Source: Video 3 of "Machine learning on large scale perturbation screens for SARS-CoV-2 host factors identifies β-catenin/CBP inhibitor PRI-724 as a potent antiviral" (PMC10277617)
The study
The authors use machine learning on knockout and drug screens to predict host factors needed by SARS-CoV-2, then test PRI-724, a small molecule that disrupts the β-catenin/CBP interaction, in virus-infected human cell lines.

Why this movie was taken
It is one of six movies (S1-S6) following the cell layer after infection with SARS-CoV-2 (B.1.617.2 isolate) or SARS-CoV-1 (Frankfurt-1), MOI 0.1, with 3 µM PRI-724, 1 µM PRI-724 or DMSO solvent only, given just before infection. The cells are A549-AT, a human lung adenocarcinoma line stably expressing ACE2 and TMPRSS2, seeded in a 96-well plate. The file has no descriptive caption; from the file order it is most probably SARS-CoV-2 with DMSO, but virus and treatment are not certain. Single panel, label-free brightfield in grey, no fluorescent marker. Images were taken hourly for 48 h (about 49 distinct frames); the last frame is labelled 48 hpi (hours post infection). No scale is given for the movie.

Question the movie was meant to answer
Does the appearance of the cell layer change over 48 h after infection in this condition, and if so, when and how?

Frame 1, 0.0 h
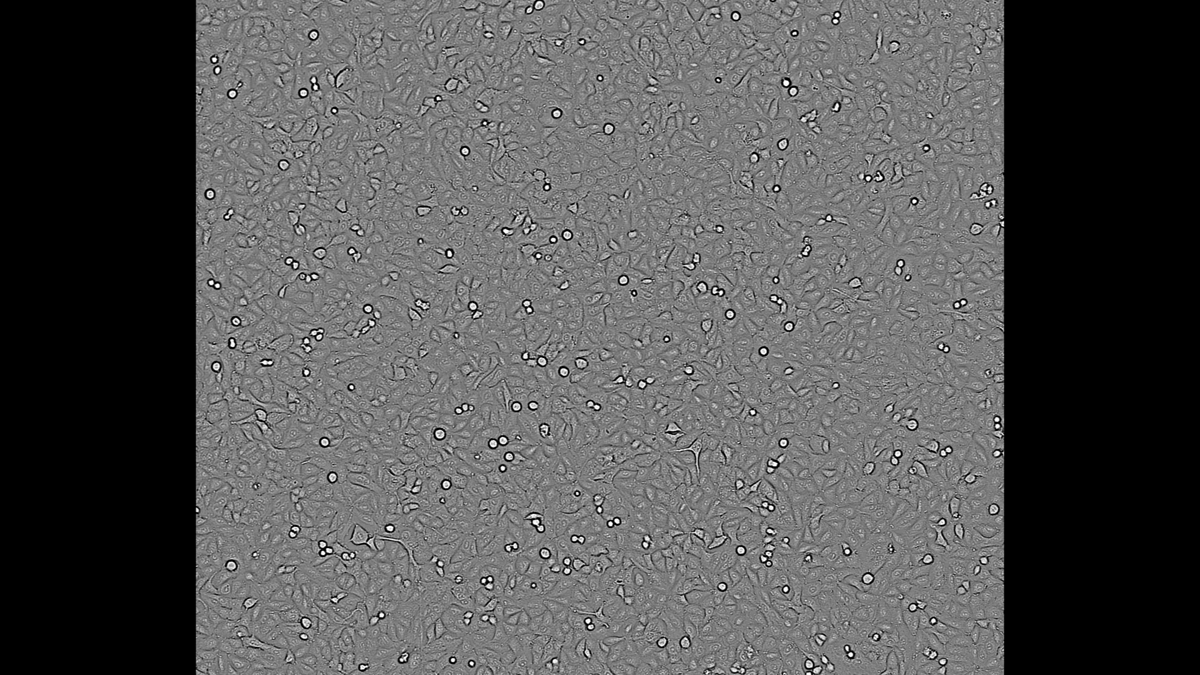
The A549-AT cells form a nearly confluent epithelial sheet, held flat by adhesion to the plastic and to one another. Each carries ACE2, the receptor for the spike of both SARS coronaviruses, and TMPRSS2, the surface protease that cleaves spike so the virus can fuse at the plasma membrane. At MOI 0.1, roughly one cell in ten should receive virus at first, so damage to the whole sheet would require progeny to spread over several replication rounds. In other work, spike on infected cells also fuses them with ACE2-bearing neighbours into syncytia, strongly so for B.1.617.2. The experiment asks whether the sheet survives this, and whether blocking β-catenin's partnership with CBP, a transcriptional coactivator, changes the outcome. This well is probably SARS-CoV-2 with solvent only, but that is not certain.

The layer now looks healthy: cells are spread and polygonal, with distinct nuclei, many showing nucleoli, and there are no large gaps or obvious syncytia. Scattered round, refractile cells are probably mitotic, since many sit in touching pairs like fresh daughters; the smallest may be dead or loosely attached. A few cells extend long processes, a normal variation in this line. Infection has left no visible mark yet, as expected before viral proteins accumulate.

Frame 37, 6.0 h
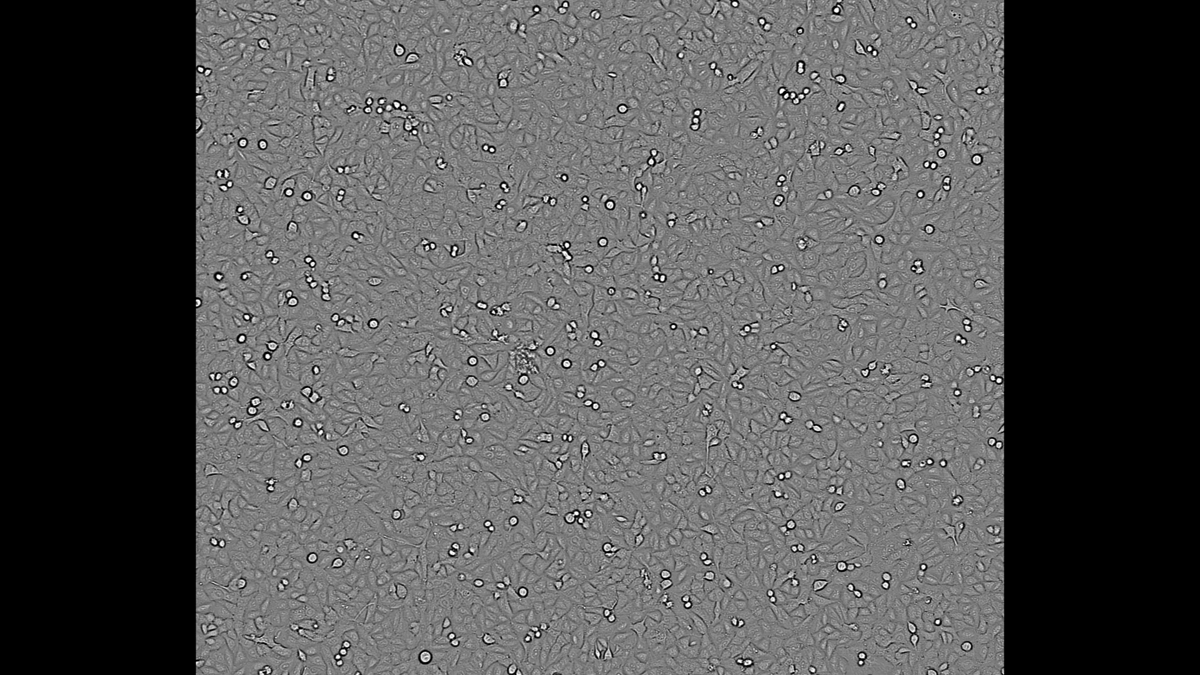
The sheet stays intact and keeps dividing through the first 6 h, so any infection is still silent at the level of cell shape. Cells remain flat, polygonal and joined, with no spreading gaps or clear syncytia. Round, refractile cells, many in touching pairs, keep appearing at new sites while others disappear from old ones, and their number rises by about a third by 6 h, mostly in the last hour. That turnover fits cells rounding up for mitosis and the daughters flattening again within an hour or two; accumulating dead cells would tend to persist, and few of these stay in place, though a few irregular, blebbed cells may be dying. The rise is therefore more probably a burst of division than early virus damage.

Infected cells are probably translating viral proteins and copying RNA on remodelled membranes, which brightfield cannot resolve. In other work, first progeny emerge at roughly 6–8 h, so secondary spread should be only beginning. A granular clump shifts far between hourly frames over a sheet that stays in place; it is probably a loose aggregate of dead cells or debris, not a syncytium or plaque.

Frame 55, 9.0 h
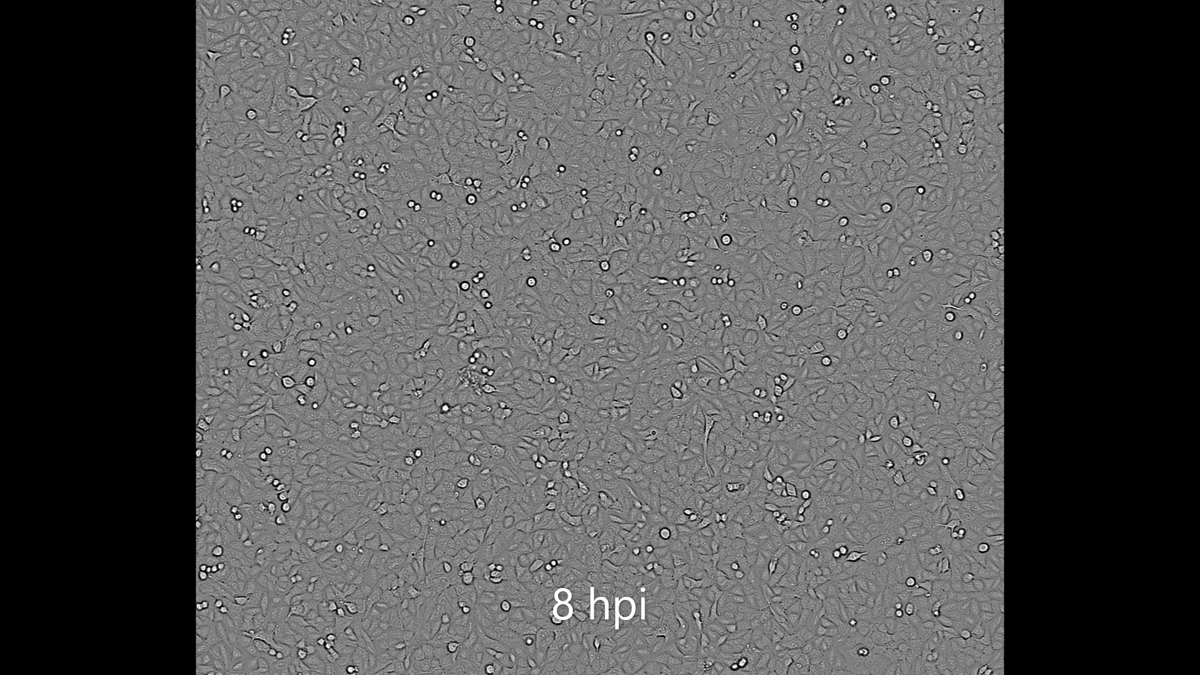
At 9 h the cell sheet is still holding together and dividing, with no visible cytopathic effect. Cells stay flat and joined, and no gap or many-nucleated patch is spreading. Round, refractile cells change sites from hour to hour, and some pairs now look angular and partly flattened, as daughters do when they re-attach after mitosis. Their number stays high to 8 h, then falls by about a fifth to near its starting level, which argues against dead cells piling up; the end of a burst of division, or crowding, would explain the dip.

If virus is replicating, the first infected cells are probably only beginning to release progeny and carry spike at their surface, so too few neighbours are committed for fusion or detachment to show. The intact sheet cannot separate this from blocked infection. The granular clump jumped again and then nearly settled while an elongated cell kept its place, supporting a loose aggregate resting on the sheet.

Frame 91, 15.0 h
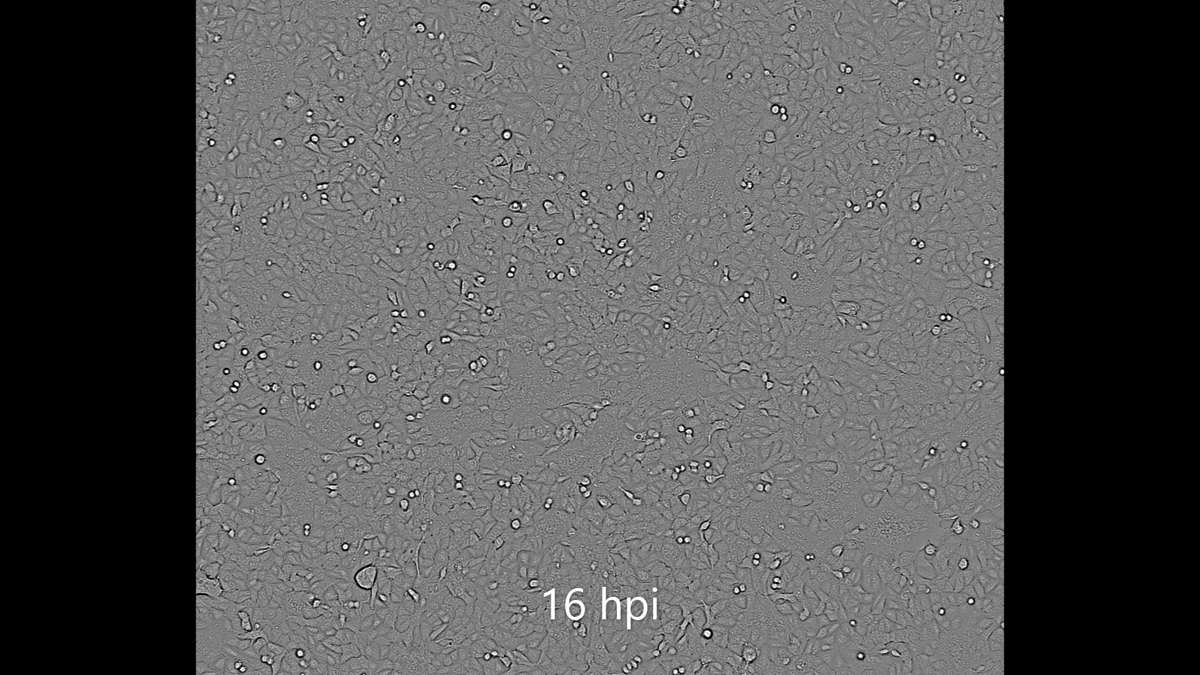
The cells are now fusing into syncytia, the first clear cytopathic effect, by 15 h. From about 11–13 h, borders begin to fade in patches near the middle of the sheet and in others nearer its edges. These patches then widen and join within a few hours, leaving broad, flat, finely granular areas. In one, a small group of clustered, round nuclei is visible by 11 h and becomes a much larger cluster by 15 h, as successive cells add their nuclei. Retracting cells and bare plastic are less likely, because no sharp torn edge forms around them.

Infected cells probably now carry enough spike at their surface to bind ACE2 on neighbours; once TMPRSS2 cleaves it, spike merges the two membranes. Each fusion also spreads viral contents without released virus, so the patches can grow outward quickly.

Round mitotic-looking cells have become fewer and are less dense inside the patches, suggesting that fused cells rarely divide; they persist in the polygonal areas. Fusion shows productive infection, but does not by itself identify the virus or treatment.

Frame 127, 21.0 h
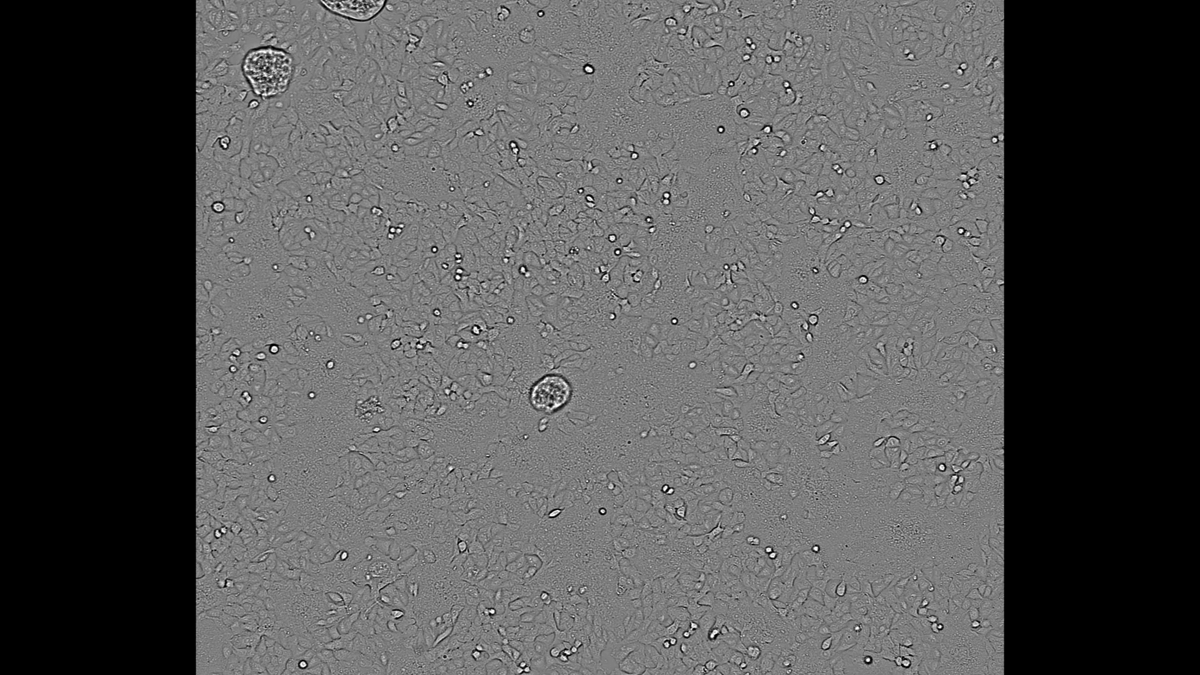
The syncytia are now consuming much of the sheet, and the first small ones have already contracted. The flat granular areas widen hour by hour and join into a broad network that divides the remaining polygonal cells into islands. One island inside a central patch shrinks from several cells to a few as its borders fade, which fits continued spike-driven fusion with the neighbours at each edge.

Near one corner, a syncytium that is flat and granular at 18 h has pulled into an angular, thick-rimmed body on the same spot by 19 h, opening a narrow strip of bare plastic beside it. It rounds up within the next hour and stays nearly in place, as a contracting cell losing adhesion would. A second appears at the nearby edge at 20 h, also beside a small gap. Another body reaches the middle of the sheet within a single hour, just as one at the opposite edge vanishes, so it may have drifted there as a loose mass.

Mitotic-looking cells keep declining, probably because fewer unfused cells remain to divide, although crowding could contribute. No sharp tear yet borders the broad flat areas.

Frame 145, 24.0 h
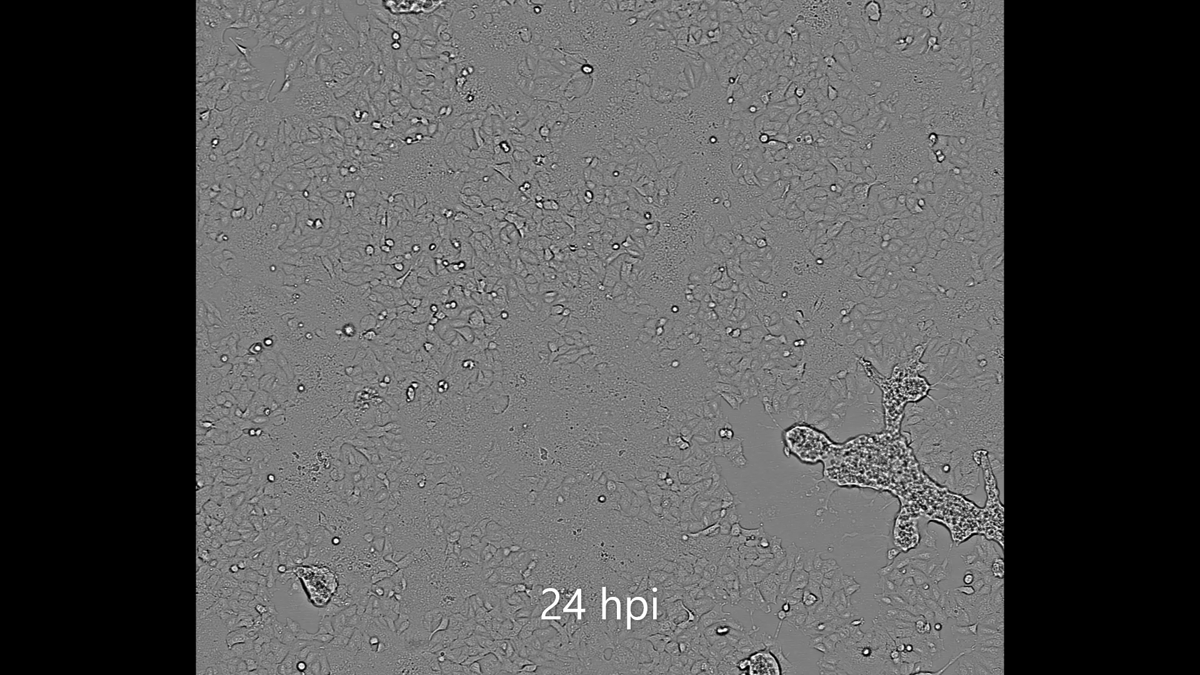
At around 24 h syncytial collapse moves from small, single bodies to large territories. The large syncytium toward the field's edge is still flat at 22 h; by 23 h it is coarsely granular and has torn open a small gap at its border. Within the next hour it pulls into a thick, branched mass and exposes smooth, bare plastic. Probably its shared actomyosin cortex kept contracting as adhesions failed, so one fused giant cell recoiled as a unit, with arms where it was still anchored. In that same hour a smaller flat patch toward the opposite edge shrinks into a compact, refractile body beside its own hole. Unfused polygonal cells stay attached around both gaps, which argues against general peeling of the sheet.

The bare plastic is much smoother than the remaining granular areas, supporting those as fused cytoplasm. The first rounded body leaves by 22 h, and the bare hole at its old site shows that it was a syncytium that contracted and then detached. Dark granules now gather in the central syncytium, perhaps early degeneration. Some round, paired cells persist in the islands, so division probably continues there.

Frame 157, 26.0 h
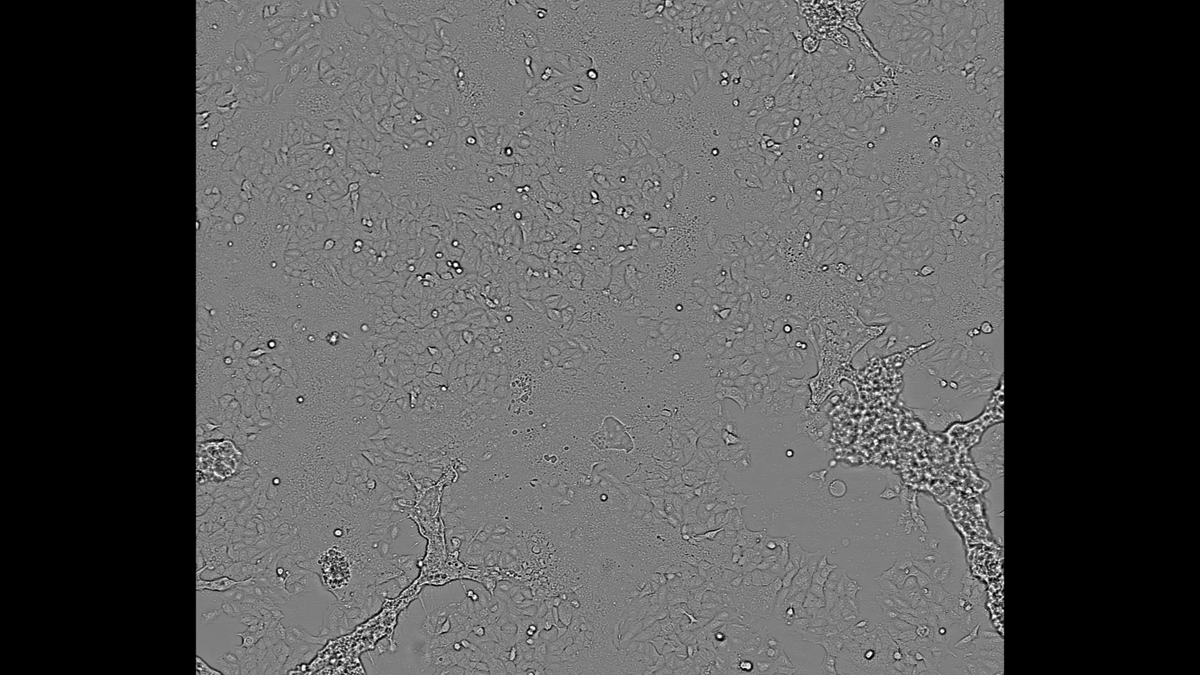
Collapse is now repeating across the sheet, so the recoils at 24 h were not isolated events. Between 25 and 26 h, a flat syncytium near the smaller collapsed body pulls into a long, forked strand. Smooth, concave edges bow between its remaining attachments, as expected of a contractile body under tension, and bare plastic opens beside it. Another contracted mass with a tapering arm appears at the opposite edge in that same hour. Dark granules had gathered there beforehand, suggesting that granularity can precede collapse, although the granular central syncytium is still mostly flat.

The first large collapsed syncytium draws in its free lobe and becomes thicker and coarsely bumpy, while fan-like arms still tether it to the layer. The bumps may be vacuoles, blebs or crowded nuclei; its height also blurs it. Polygonal cells remain attached beside the bare areas, so failure still follows fused territories. Infected syncytia probably reached a similar late stage around the same time, with contraction overcoming weakening adhesion.

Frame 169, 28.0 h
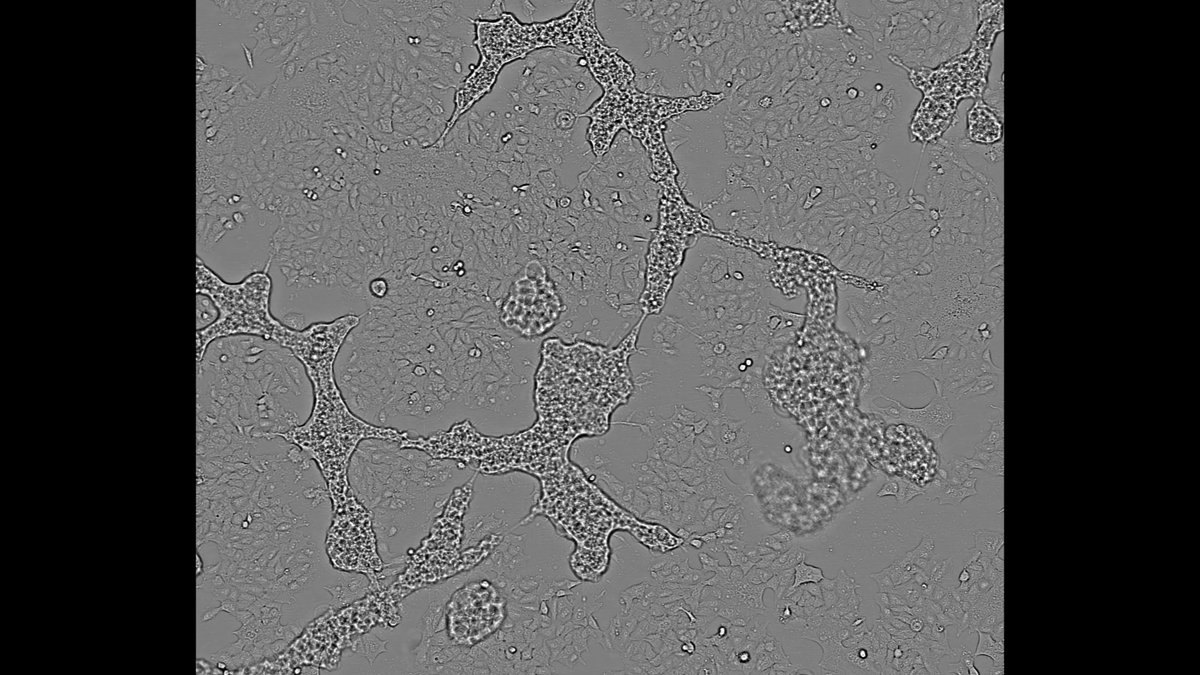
The fused network now collapses almost as a whole, in two steps. By 27 h, the broad central syncytium has contracted into thick, branching cords; by 28 h, the flat areas toward two other edges have followed. Dark granules gathered in the central and upper areas before each gave way, strengthening granularity as a warning sign. Because fused cells share one cytoplasm and probably one contractile cortex, a local loss of adhesion can shift load onto the remaining anchors, so failure may spread along the network within an hour.

The central mass then draws in arms and thickens, while its links to neighbouring masses thin to fine tethers. One arm is replaced by a rounded body nearby, which may have pinched off or drifted in. The oldest collapsed syncytium loses its hold at the field's edge, curls and blurs as it lifts out of focus.

Islands of polygonal cells remain spread beside bare plastic. They have so far escaped fusion, but may still be infected.

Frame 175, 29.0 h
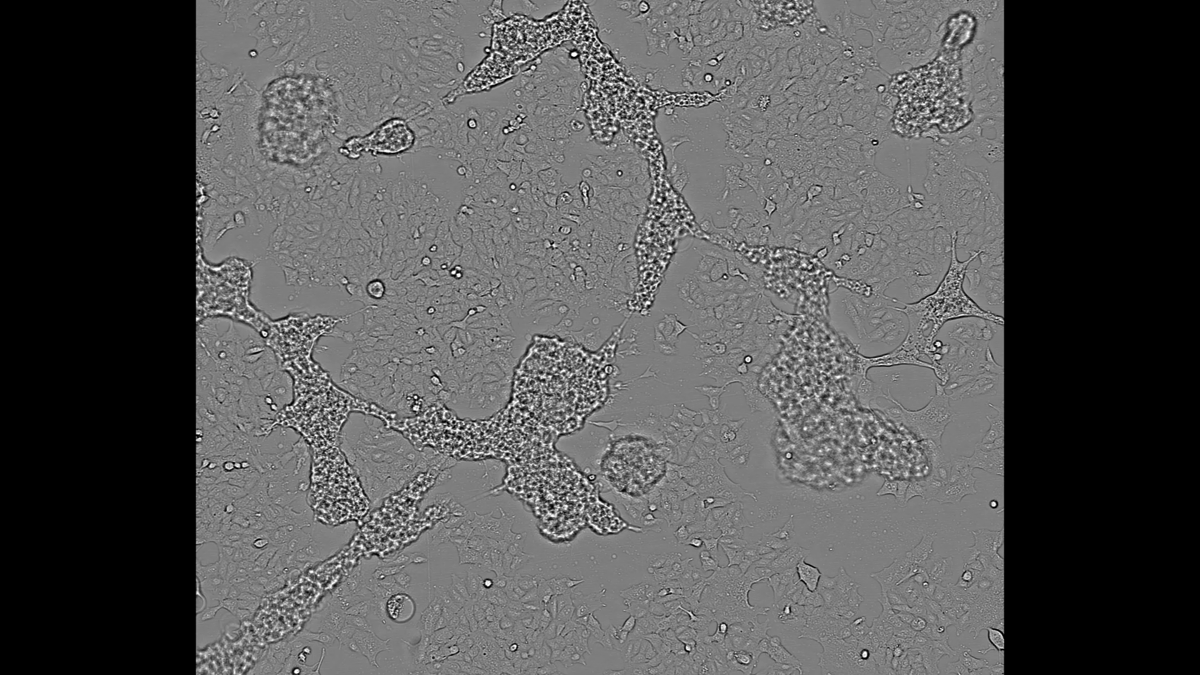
The syncytia have moved from sudden recoil to slower compaction, although one late collapse still occurs. The central mass draws in its lower lobe and side arm, becoming broader and coarser while a thin retraction fibre marks the arm's former reach. Neighbouring masses also shorten their forks, so contraction probably continues as the remaining anchors fail. Near the opposite edge, a previously flat area becomes a thin web with concave borders around bare plastic, suggesting a newly tensed syncytium. The oldest collapsed mass folds its free lobe into a compact, blurred block, as expected after losing substrate attachment.

Rounded bodies change sites again, so they are loose; their origin remains uncertain. One new clear sphere with granular material pushed to one side may be a ballooned, dying cell or syncytial fragment whose membrane has lost cortical support.

Unfused islands stay spread, with a few round cells, so destruction still largely follows the fused territories.

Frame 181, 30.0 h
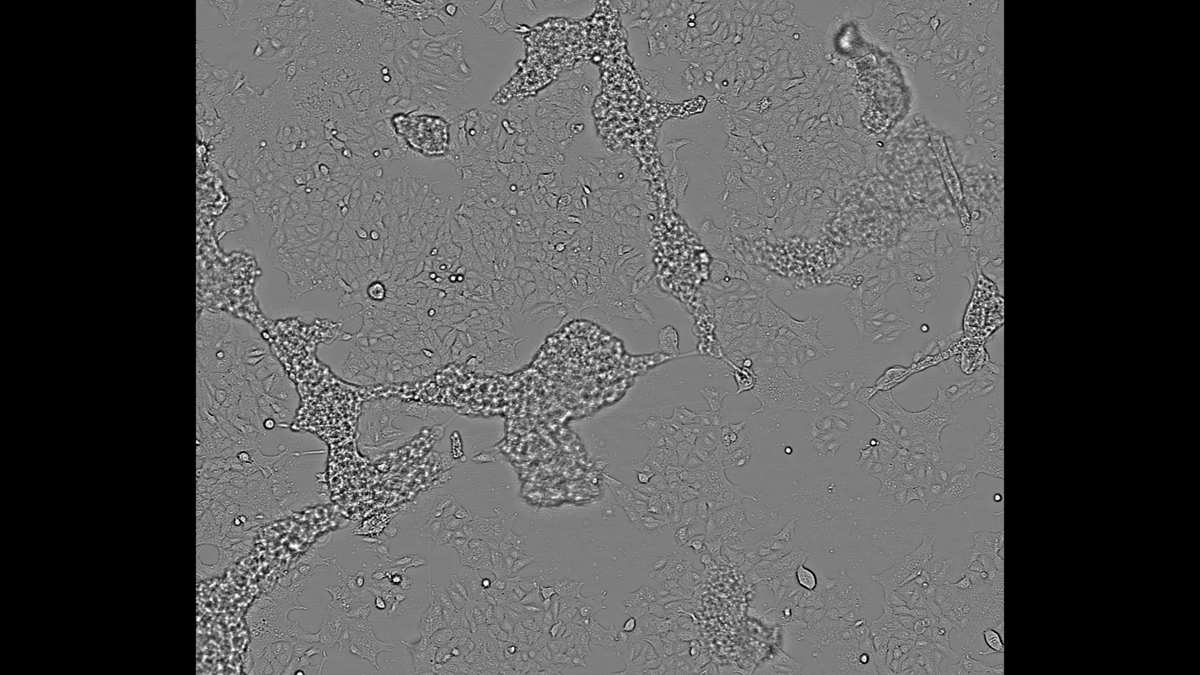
The syncytial network is now breaking into separate pieces, and some are peeling away. The link between the upper cord and the large mass beside it has parted. That mass has swung toward its remaining hold and blurred as it lifted out of focus, probably because tension and fluid motion outweighed its last adhesions. Spread, unfused cells lie where it had rested, so it was probably already partly raised above them.

The upper cord stays tethered to the central mass by a fine thread. The central mass has lost its lower side arm, and its lower lobe blurs, suggesting that it is lifting too. The late-collapsing web near the opposite edge contracts into a compact body with one long arm. Two neighbouring masses now meet, but brightfield cannot tell fusion from overlap.

The loose clumps and clear sphere leave their sites, while another blurred clump appears elsewhere, probably drifted in. Unfused islands remain attached and spread, although hidden infection remains possible.

